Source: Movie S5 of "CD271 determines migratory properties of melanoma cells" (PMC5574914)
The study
The authors examine CD271 in patient melanoma metastases and public expression data, and change its level in cultured human melanoma cells to ask what it does in cell migration.

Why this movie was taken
It is one of three scratch-wound movies (S4-S6) of T20/02 cells, a strain derived from a patient's melanoma. The set covers cells with a stable shRNA against CD271 (sh#3), cells with a control shRNA (shCtl.) and GFP-expressing cells. The caption does not say which of these is shown here, so the condition is unsure. For the assay, 30 000 cells per well were seeded in 96-well plates and a straight wound was scratched with a wound-maker tool. The movie is a single panel of greyscale transmitted-light live imaging with no fluorescent marker visible. The paper states imaging every 3 h for 72 h; the printed clock reads day 0, 21:00 in the first frame supplied and day 1, 6:00 in the last, which does not obviously match 25 frames at that interval. Scale bar 300 µm.

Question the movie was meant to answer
How do the cells and the width of the scratch behave over time in this condition, for comparison with the other two?

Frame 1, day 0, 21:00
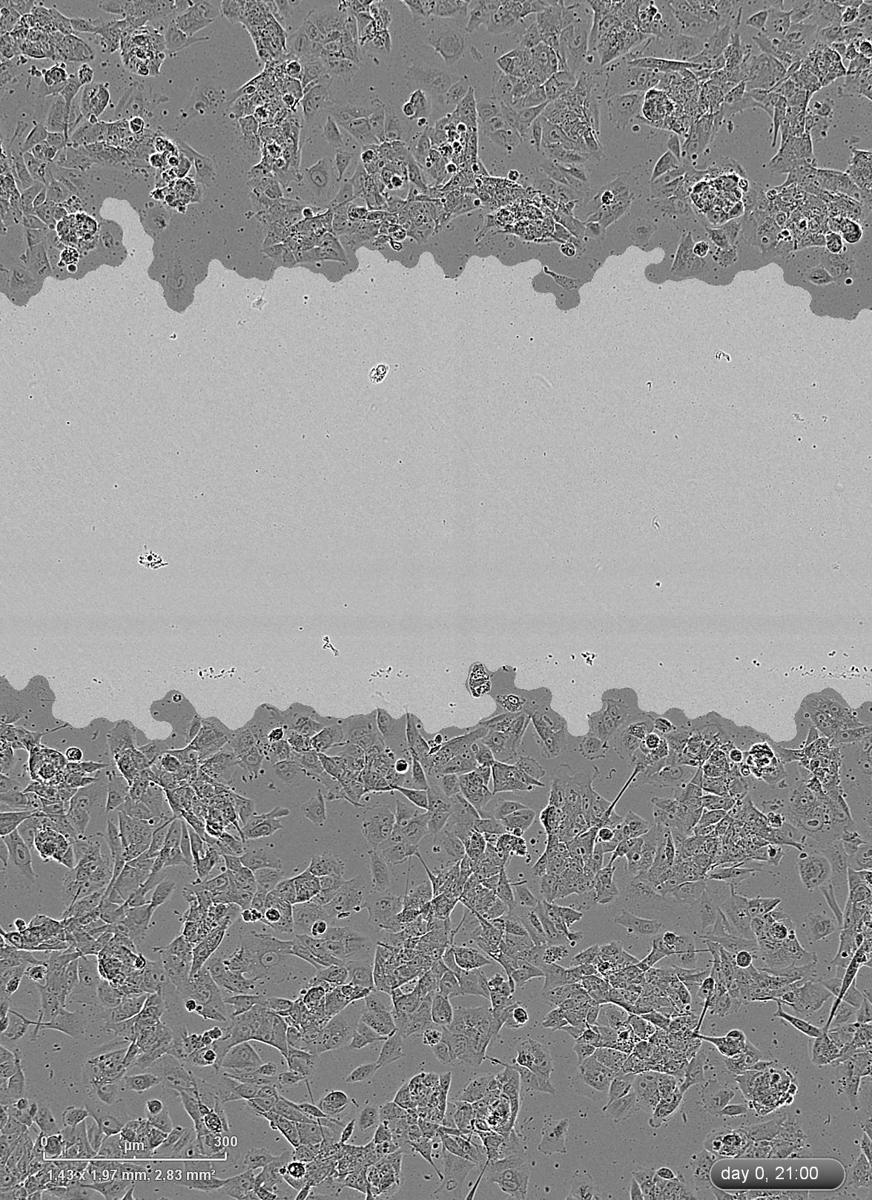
These human melanoma cells (T20/02, patient-derived) have lost their neighbours along a straight scratch, and the assay asks how well they re-enter the bare strip. Melanoma cells descend from the melanocyte lineage of the neural crest, as do cells that normally carry CD271, the low-affinity neurotrophin receptor. In general, a cell at a free edge extends an actin-rich protrusion, grips the substrate through integrins and pulls its body forward by actomyosin contraction; division behind the edge can also help fill a gap over days. Whether these cells carry the CD271 shRNA, the control shRNA or GFP is not stated, so no effect can yet be assigned to the receptor.

At this point the wound is wide open, roughly 700 µm across, with only isolated bodies or fragments inside it. The flanking cells form a patchy, incompletely confluent layer: flat polygonal cells, spindle cells with long processes, and piled clumps suggesting that they adhere to one another. Bright round cells may be dividing, dying or loosely attached. A few cells lead the margins, but there is no broad advancing sheet. The smooth lobed border is probably an analysis overlay around the cells, so its lobes should not be read as lamellipodia.

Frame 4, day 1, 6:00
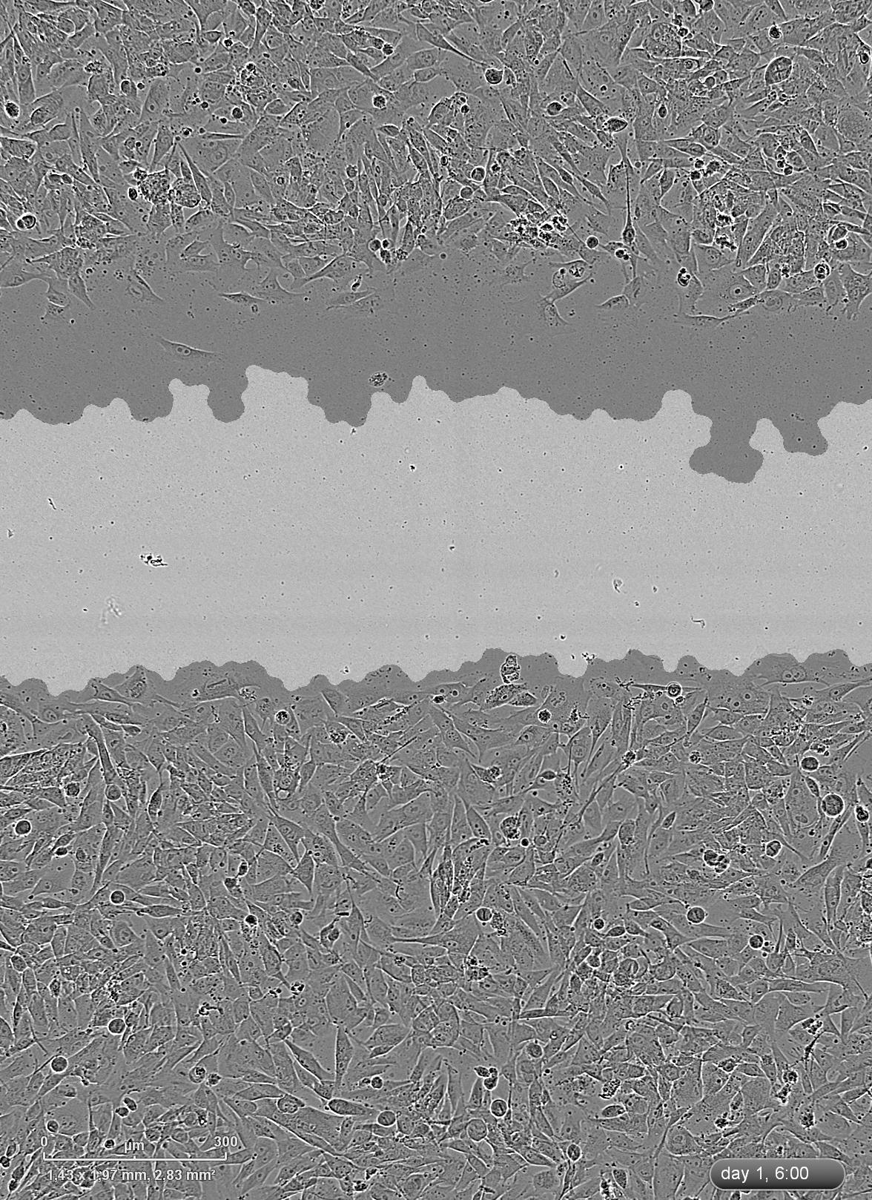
The flanking melanoma cells have mainly spread and dispersed, while entry into the wound is still slow. Within the first 3 h the piled clumps loosen and the patchy layer becomes a nearly continuous mat of flat and spindle cells. That is too fast for division alone, so cells are probably re-spreading and crawling into local spaces, perhaps recovering from the scratch and washing. This weakens my suggestion that the clumps reflect lasting cell-cell adhesion.

Both fronts advance by only some tens of micrometres over 9 h, leaving roughly 600 µm between the main cell edges. The abrupt narrowing between 3:00 and 6:00 is largely false: the overlay now covers bare substrate beside the upper front, so its width overstates closure. One spindle cell lies ahead of that front, separate from its neighbours, and other leaders are loosely spaced, which fits individual, mesenchymal-like migration more than a cohesive sheet. Division may contribute, but the round cells alone do not show it.

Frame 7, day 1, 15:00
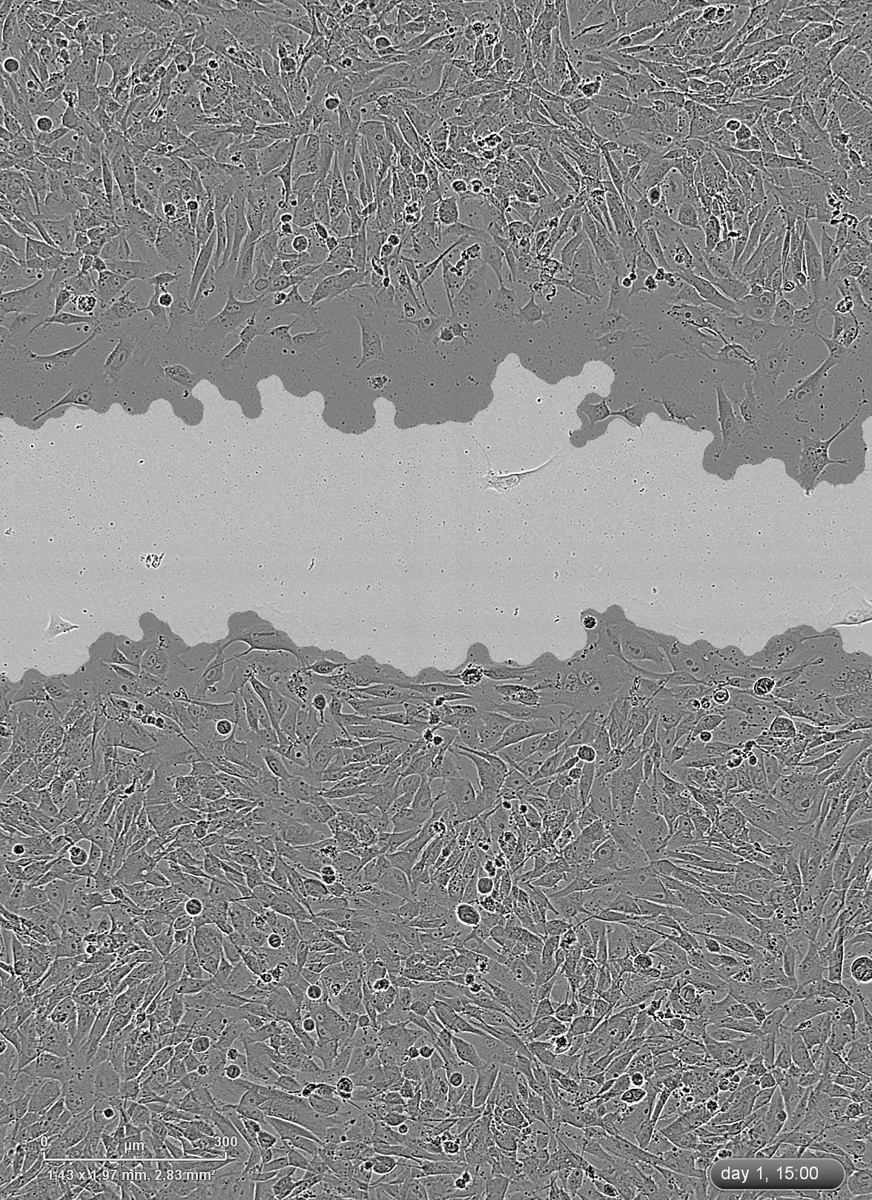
The melanoma cells now invade the gap mainly as individuals, and the two margins behave differently. From the upper margin, spindle and multipolar cells spread into the strip with bare substrate between them; the foremost lie some 200 µm beyond the denser layer. The lower margin gains only about 50 µm and stays compact, with broad, flat cells and others lying along the edge. Roughly 500 µm separates the main layers, less where scouts lead.

Scouting is not steadily forward: an isolated cell far ahead of the upper front at 12:00 is absent from there at 15:00, so it probably turned back or moved sideways, although 3 h sampling prevents secure tracking. Weak contact between neighbours would favour such dispersal, probably driven by actin protrusion and integrin traction; any role for CD271 remains untestable here.

The overlay also excludes obvious cells in the gap, so it can understate entry as well as overstate it; its transient tongues are not cell advance and retreat.

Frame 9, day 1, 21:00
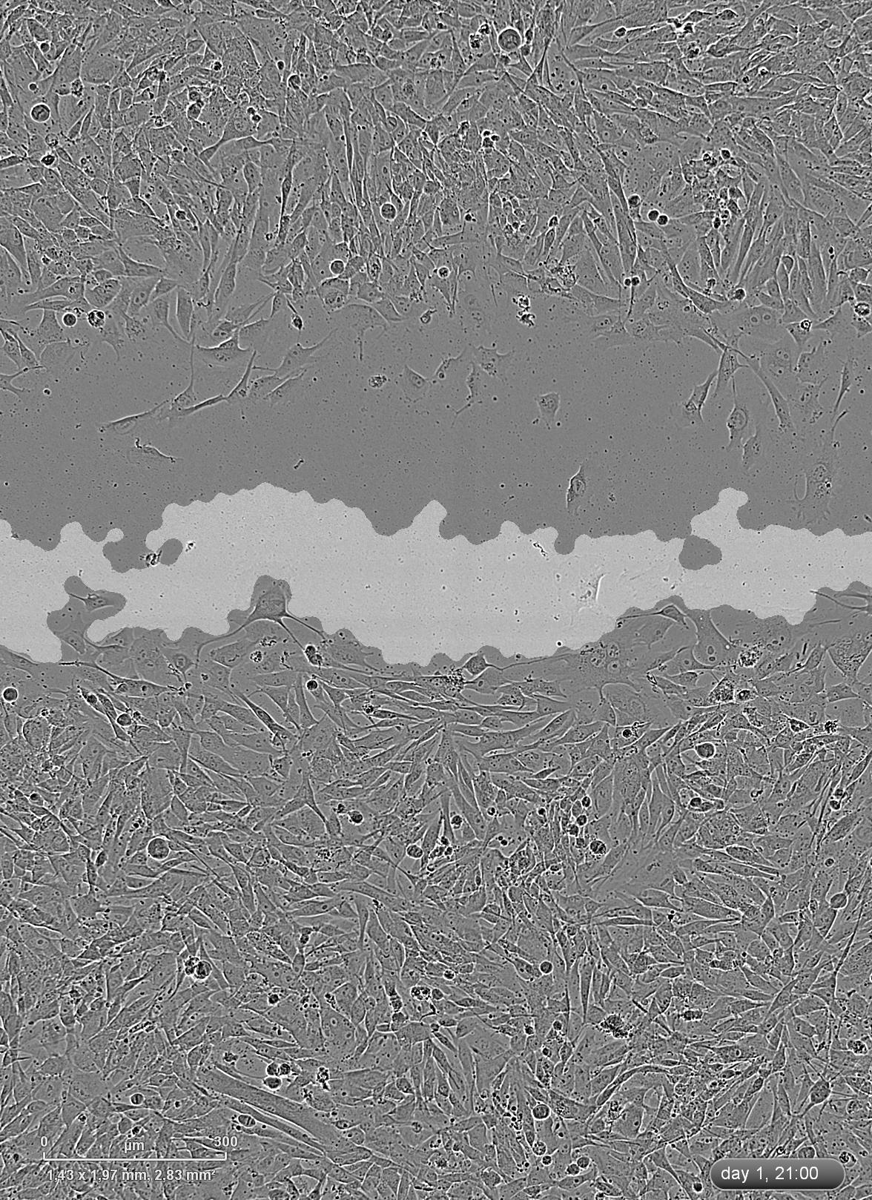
The melanoma cells keep exploring the strip, but the dense populations behind them have hardly moved, so 6 h of motility brings little net closure. The compact layers remain about 500-550 µm apart, indistinguishable from before, while the overlay gap shrinks by roughly half because it now covers mostly bare substrate below the upper front.

The upper scouts change shape, neighbours and position: spindle cells lie in loose strands, some nearly parallel to the wound, and the long-tailed scout of 15:00 is no longer in place. Another cell occupies a similar depth, but I cannot securely link them. This turnover fits weakly directed crawling, probably with repeated protrusion and repolarisation, rather than a pushing sheet.

The lower margin is less uniformly compact than I described: a broad-fronted cell now projects about 100 µm, still joined to the edge by thin trailing processes. Its rear probably releases adhesions slowly while the front pulls. Nearby edge cells lie along the wound, an orientation that would favour sideways movement over entry.

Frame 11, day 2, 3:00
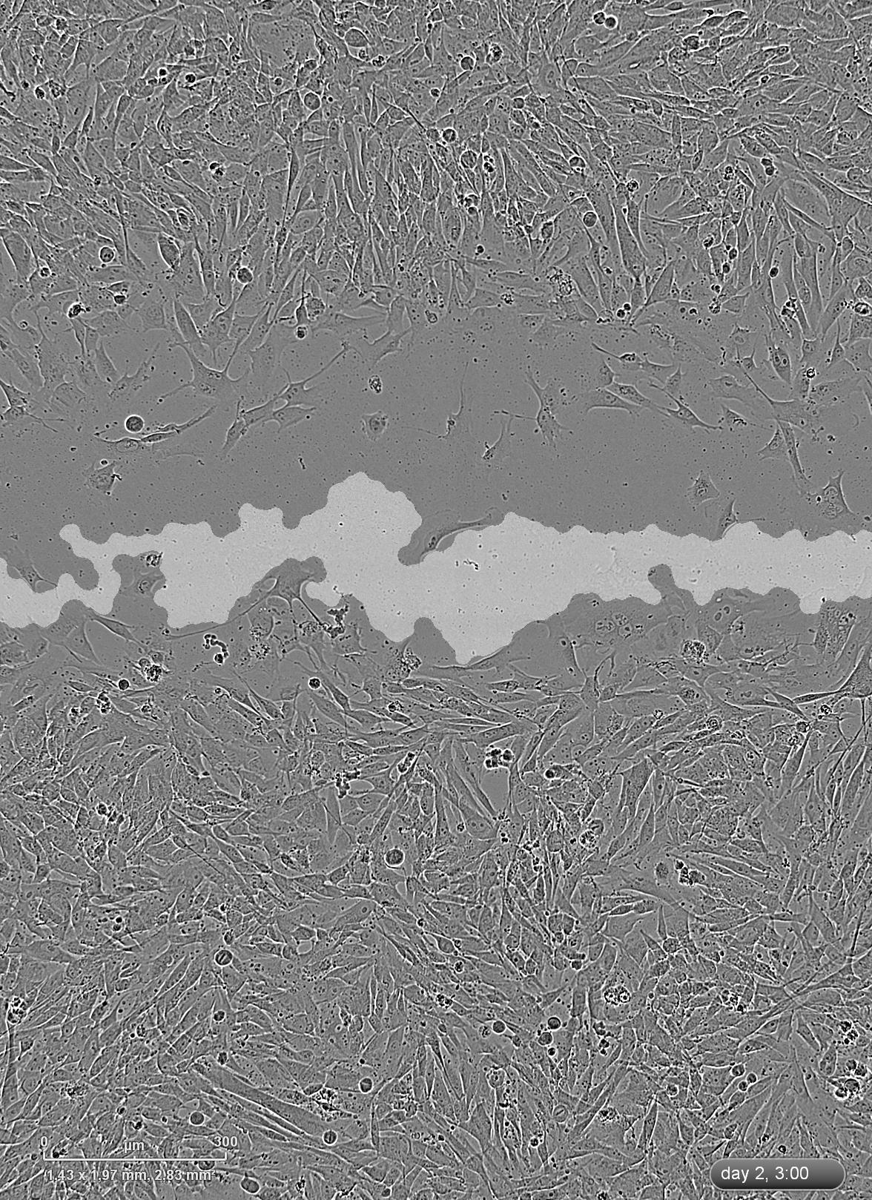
The melanoma cells now enter from both sides, but patchily, so the wound narrows where leaders gather while the main layers behind them lag. Along part of the lower margin, broad, flat cells have moved up by roughly 50 µm, whereas the neighbouring stretch barely advances. Spreading probably accounts for some of this gain, with lamellipodial traction adding to it.

The projecting lower cell gains only about 30 µm in 6 h and keeps its long side processes. Their persistence supports slow rear release, probably a brake on its advance, and flat cells occupy the area behind it.

Upper scouts are more numerous in loose groups to either side, while the central stretch of the front stays sparse. A separate elongated cell now lies mid-gap, about 350 µm past the upper layer but only some 200 µm from the lower one. It probably came from below: an isolated cell sat about 85 µm ahead of the lower margin at day 1, 21:00, and an elongated one lay between the two places at day 2, 0:00. If they are one cell, it crawled at roughly 40-45 µm/h, far faster than the layers. A rounded cell among the scouts could be in mitosis or detaching, but no daughters are visible. The overlay still hides much bare substrate.

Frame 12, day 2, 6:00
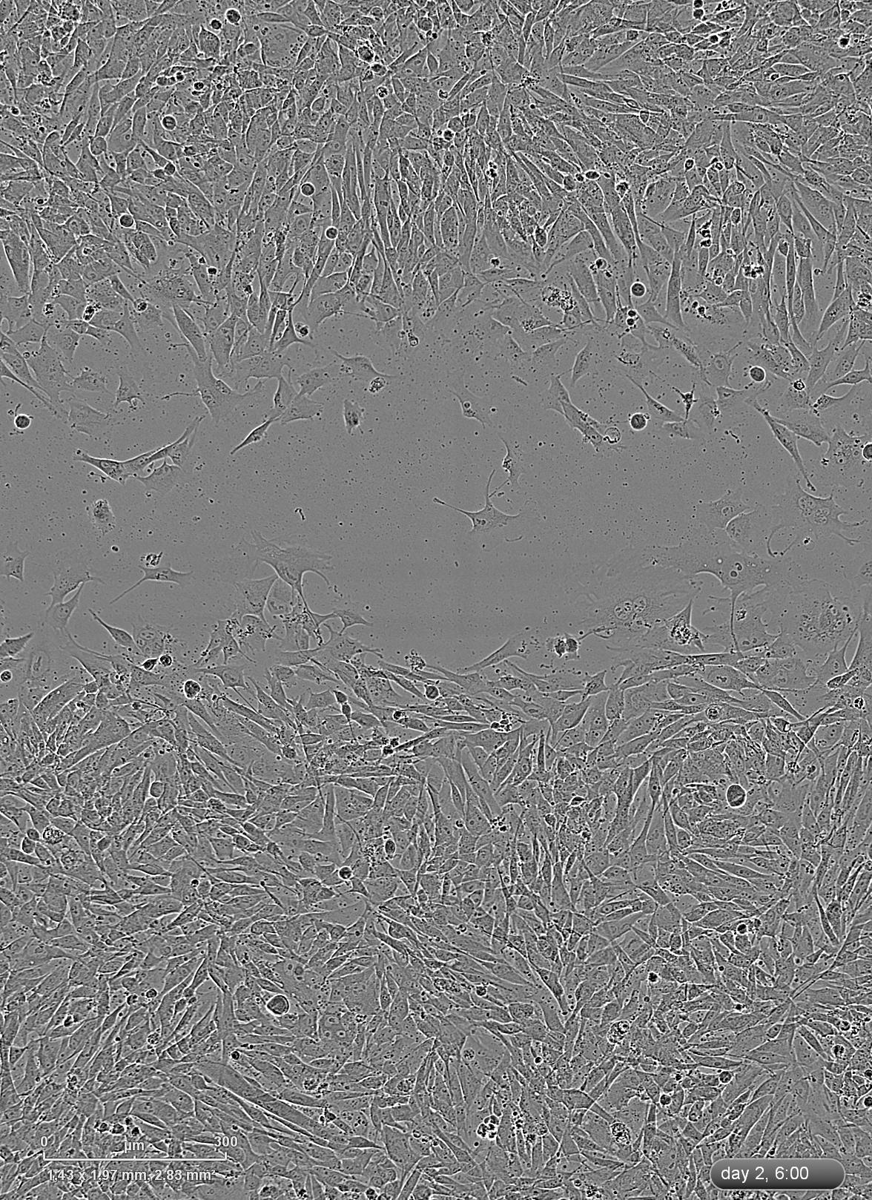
The melanoma cells again reshape and advance locally without closing the wound. The projecting lower cell fans its front into a broad, thin lamella and gains roughly 30-40 µm. Its long process along the edge is gone while other tethers persist, so it has probably released part of its rear while actin polymerisation pushes the front. Further along the margin, a second broad cell, with two nuclei, enters on a thin stalk and nearly reaches the upper scouts.

The mid-gap elongated cell is probably the multipolar one now some 85 µm away. It has reversed along the wound yet moved about 40 µm further from the lower side it probably came from, so it repolarised while still slowly crossing.

A rounded doublet sits about where an elongated edge cell lay 3 h earlier. It could be a division, but its granular texture also allows death.

The overlay has vanished, yet the central dense layers remain about 550 µm apart, so its loss is not closure.

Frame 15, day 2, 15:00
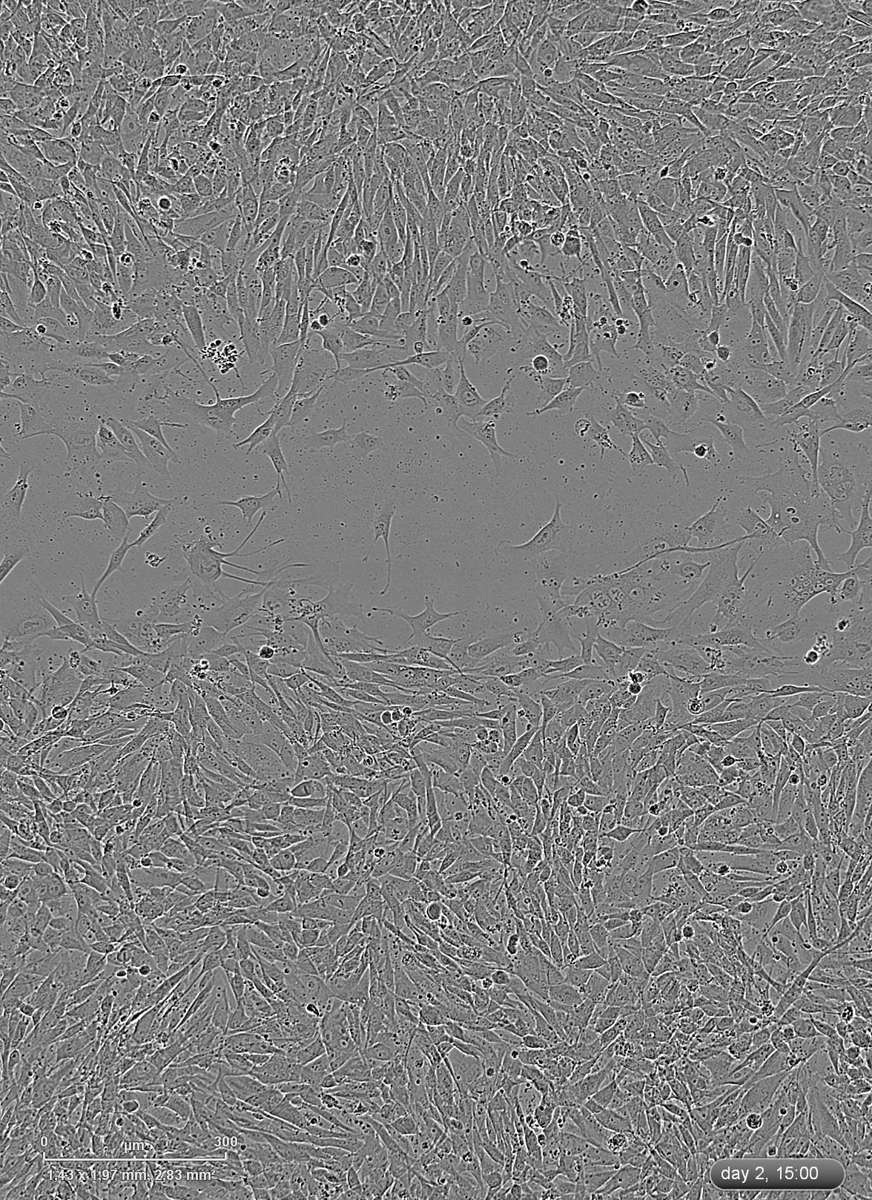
The melanoma cells are now closing the wound by loose bridging: near both ends of the imaged strip, cells from the two sides form sparse chains across it, while the middle stays open. Centrally, upper leaders advance by roughly 100 µm, but the dense layers behind move little and remain about 500 µm apart.

Division now adds cells at the front. An isolated flat scout below the upper layer has a small round body beside it at 9:00; by 12:00 a mirror-image pair joined by a thin bridge stands in its place, and by 15:00 two separately spread cells lie about 60 µm apart. That sequence is best explained by mitosis followed by daughter spreading.

The projecting lower cell turns along the wound instead of crossing. It moves little until 12:00, then shifts some 80 µm sideways by 15:00, trailing several long, thin fibres. This fits slow rear-adhesion release followed by faster contraction, supporting the brake I proposed. The other broad cell, recognisable by its two nuclei, leaves its stalk and moves about 130 µm toward the upper side and along the wound, drawing out a tail more than 300 µm long.

The mid-gap cell has left by 9:00; two spindle cells later occupy the centre, origins unknown. The rounded doublet is also gone by 9:00, so its fate is unresolved. A beaded cluster near the upper front is probably a dying cell.

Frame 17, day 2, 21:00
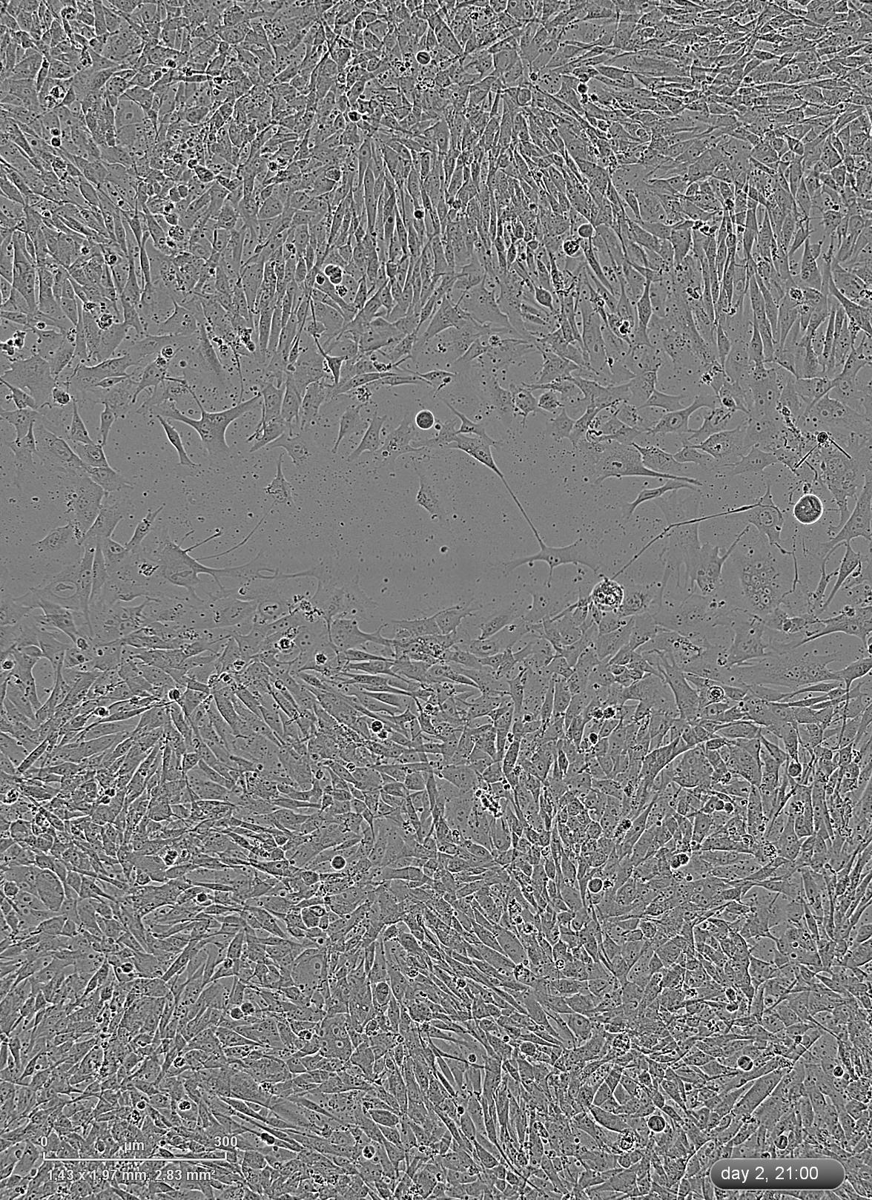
The melanoma cells now fill in behind their leaders rather than pushing the front on. More spindle and multipolar cells occupy the zone below the dense upper layer, and more cells gather where loose chains cross the wound near one end, but the central strip stays largely bare, with a few single cells.

One mid-gap cell probably shows the rear brake being released. At 15:00 it carries a tail about 100 µm long toward the lower margin; by 18:00 its body has crawled some 70 µm toward the upper side and the whole cell is drawn out to about 160 µm; by 21:00 a short, tailless cell lies close by, probably after adhesion failure and retraction. By 21:00 an upper leader is joined by a process about 140 µm long to a cell near the lower side, a contact of single cells rather than sheets. The projecting lower cell barely advances and keeps long fibres.

The binucleate broad cell at one end of the long strand contracts into a multipolar shape by 18:00, and by 21:00 a round body about 45 µm across sits in its place while the strand persists. It has rounded for mitosis or is swelling before death. At the other end of the strand, a second cell contracts irregularly into a granular ball and is probably dying.

